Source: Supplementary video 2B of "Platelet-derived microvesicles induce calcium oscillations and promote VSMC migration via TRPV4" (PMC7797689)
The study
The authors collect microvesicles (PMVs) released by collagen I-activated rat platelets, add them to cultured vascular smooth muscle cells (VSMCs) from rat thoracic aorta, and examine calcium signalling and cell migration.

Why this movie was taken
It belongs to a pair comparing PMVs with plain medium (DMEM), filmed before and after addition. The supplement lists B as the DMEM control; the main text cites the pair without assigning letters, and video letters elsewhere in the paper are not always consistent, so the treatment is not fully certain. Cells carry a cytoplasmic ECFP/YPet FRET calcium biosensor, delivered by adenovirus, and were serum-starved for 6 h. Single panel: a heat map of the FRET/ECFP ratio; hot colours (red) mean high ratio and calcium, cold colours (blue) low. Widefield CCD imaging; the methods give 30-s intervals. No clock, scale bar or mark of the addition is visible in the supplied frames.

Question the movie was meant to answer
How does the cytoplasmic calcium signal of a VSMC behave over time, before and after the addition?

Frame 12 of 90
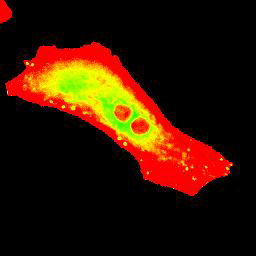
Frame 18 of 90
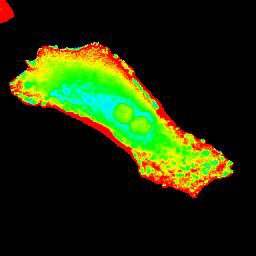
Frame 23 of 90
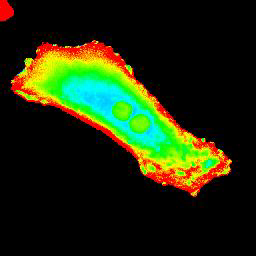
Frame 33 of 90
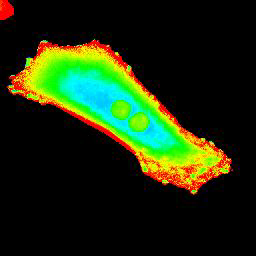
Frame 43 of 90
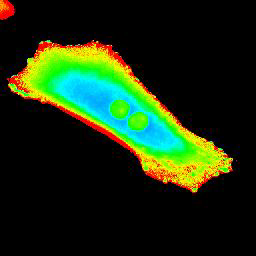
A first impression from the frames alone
The low-calcium opening consists of images that recur at the end, so the frame-12 jump may be a splice rather than a recorded calcium rise. The notes record that frames 1–8 match frames 83–90, frame 10 matches 82, and frame 9 matches 11, noise included. Nuclear position runs smoothly from frame 81 into these images but jumps between frames 11 and 12. The simplest inference is that frame 12 is the earliest real image and that late images were placed before it. The movie would then show only a decline from an already high reading, with no true baseline and no observed onset. That changes the biology: a cell stressed by handling or by early exposure would look the same as one stimulated at frame 12. Frame order cannot show whether this was an export error, a loop or a deliberate filler.

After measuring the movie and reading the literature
Calcium movie opens with its own late frames
The calm low-calcium opening of this one-cell movie is made of images that fit at its end, so the sudden rise at frame 12 is very probably an edit point and not a recorded event; why the frames were placed there is unknown.

This movie should show a muscle cell at rest and then its calcium response. The test that would settle its order, raw timestamps, cannot be run. From the published file, 9 of the 11 opening frames are pixel-identical to frames 82-90; the other two, 9 and 11, match only each other.

Identity has no direction, so I looked for a clock in the cell. Both nuclei creep through the cytoplasm. The creep runs unbroken from frame 81 into 82-90 but jumps 10.8 and 7.8 px in x between 11 and 12, while the cell body does not move in x. Carried forward, it puts frames 9/11 at a 91st position to within 0.2 px, inside the error of held-out forecasts. The opening frames share the outline of frame 81 (overlap 0.977) more than that of frame 12 (0.921), and their smoothest order, 10,1-8,9, follows on from 81. I therefore hold at about 95% that late images were placed before frame 12 in this one movie, and slightly lower for frames 9/11.

Some measurements are weak or unhelpful. Videos 4C and 3A also shift at their rises, so a field jump alone proves nothing. Nucleus 1 strays up to 0.56 px from its fitted line in 82-90. A nuclear control in 3C failed its own check on the main movie, so I have no valid control for nuclear jumps at a genuine rise.

What is seen is a cell already clipped at the top of the colour scale at frame 12 and declining to frame 90. The onset is not in the file if the splice reading holds. Whether a baseline was recorded elsewhere, and how the frames came to be placed, is untested. This limits one example; it does not test the averages of 23 treated and 10 control cells.

The cell sits in the PMVs row of Figure 2C and the 2A cell in the DMEM row, so the labels are swapped relative to the figure. The '0 s' panel looks by eye like frame 9/11, so it is probably a late image; this was not measured.

Elsewhere, 0 of 5 opened movies have exact late copies before the rise. In 1 of 5 (4C), frame 11 looks like a late frame, and 1 of 5 (3C) has exact repeats within its plateau. A shared stack-assembly error is plausible but untested, and intent cannot be judged.

I found no mention of frame reuse in the text and supplement read, and no correction. The nearest opened paper on the problem, PMC4941872, concerns duplicated figure panels. This is an artefact of assembly, not biology.

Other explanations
(1) Frames 1-11 are true baseline and 82-90 are copies padded on the end (about 4%). For: identity has no direction; a dish bump at addition can shift the field, as in 4C and 3A. Against: the copies would have to join frame 81 with an ordinary step, match its outline (0.977-0.980), continue the drift within forecast error, and do so only when rearranged to 10,1-8.
(2) Real contraction threw the nuclei about 10 px and they later returned. For: area falls about 3% at 11->12. Against: does not produce identical frames, so it also needs rival 1 (included in its 4%).
(3) Encoder or player loop (about 1%). For: loops repeat blocks. Against: the order 83-91, 82, 91 is not a wrap, and image 9/11 is absent from the tail.
(4) Main sequence reversed in time (under 1%). For: drift has no intrinsic arrow. Against: fast-then-slow decline, and Figure 2C labels the frame-12-like panel ~100 s and the frame-25-like panel ~500 s.
An export or stack-assembly error is a possible cause of the splice, not a rival; misplaced-looking frames in 4C and possibly 4B make a shared assembly problem plausible, untested.

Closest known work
Nearest on the movie: PMC7797689 (source, opened in large part) presents the same cell as a before/after response and does not mention the repeats in what I read.
Nearest on the kind of problem: PMC4941872 (opened at passages) classifies identical images presented as different conditions in papers. Same: one image standing for two states. Differs: figure panels, not movie frames; it is not about this paper. Cited for the class only, with no judgement of intent.
PMC10816018 (opened at passages): review citing the source's TRPV4 conclusion, not the movie.
PMC13558592 (abstract opening only): frame-duplication detection in general video.
PMC8481604 (abstract opening only): later PMV paper, not a correction.
Two searches surfaced no correction. What is left as new is only the data-quality note for this movie.

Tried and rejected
The first nuclear tracker locked on to cell edges and was replaced. A check returned nothing and was rerun in parts. A nuclear-patch control in 3C was rejected: in the main movie it gave (-6,-9) px where +8,+11 is known, apparently matching one nucleus to the other; its 3C value (7 px against a body shift of 2 px) would count against my use of nuclear jumps if real, but cannot be trusted. A noise-based bleaching clock was not decisive because clipping hides noise at 12-16. Neighbour-cell edges (row 14 to 22 at 11->12; 16-17 across 81->82) agree, but a field shift could explain the first step. I could not decide which copy is original in 3C. My earlier statement of no misplaced late images elsewhere was narrowed after finding 4C frame 11.

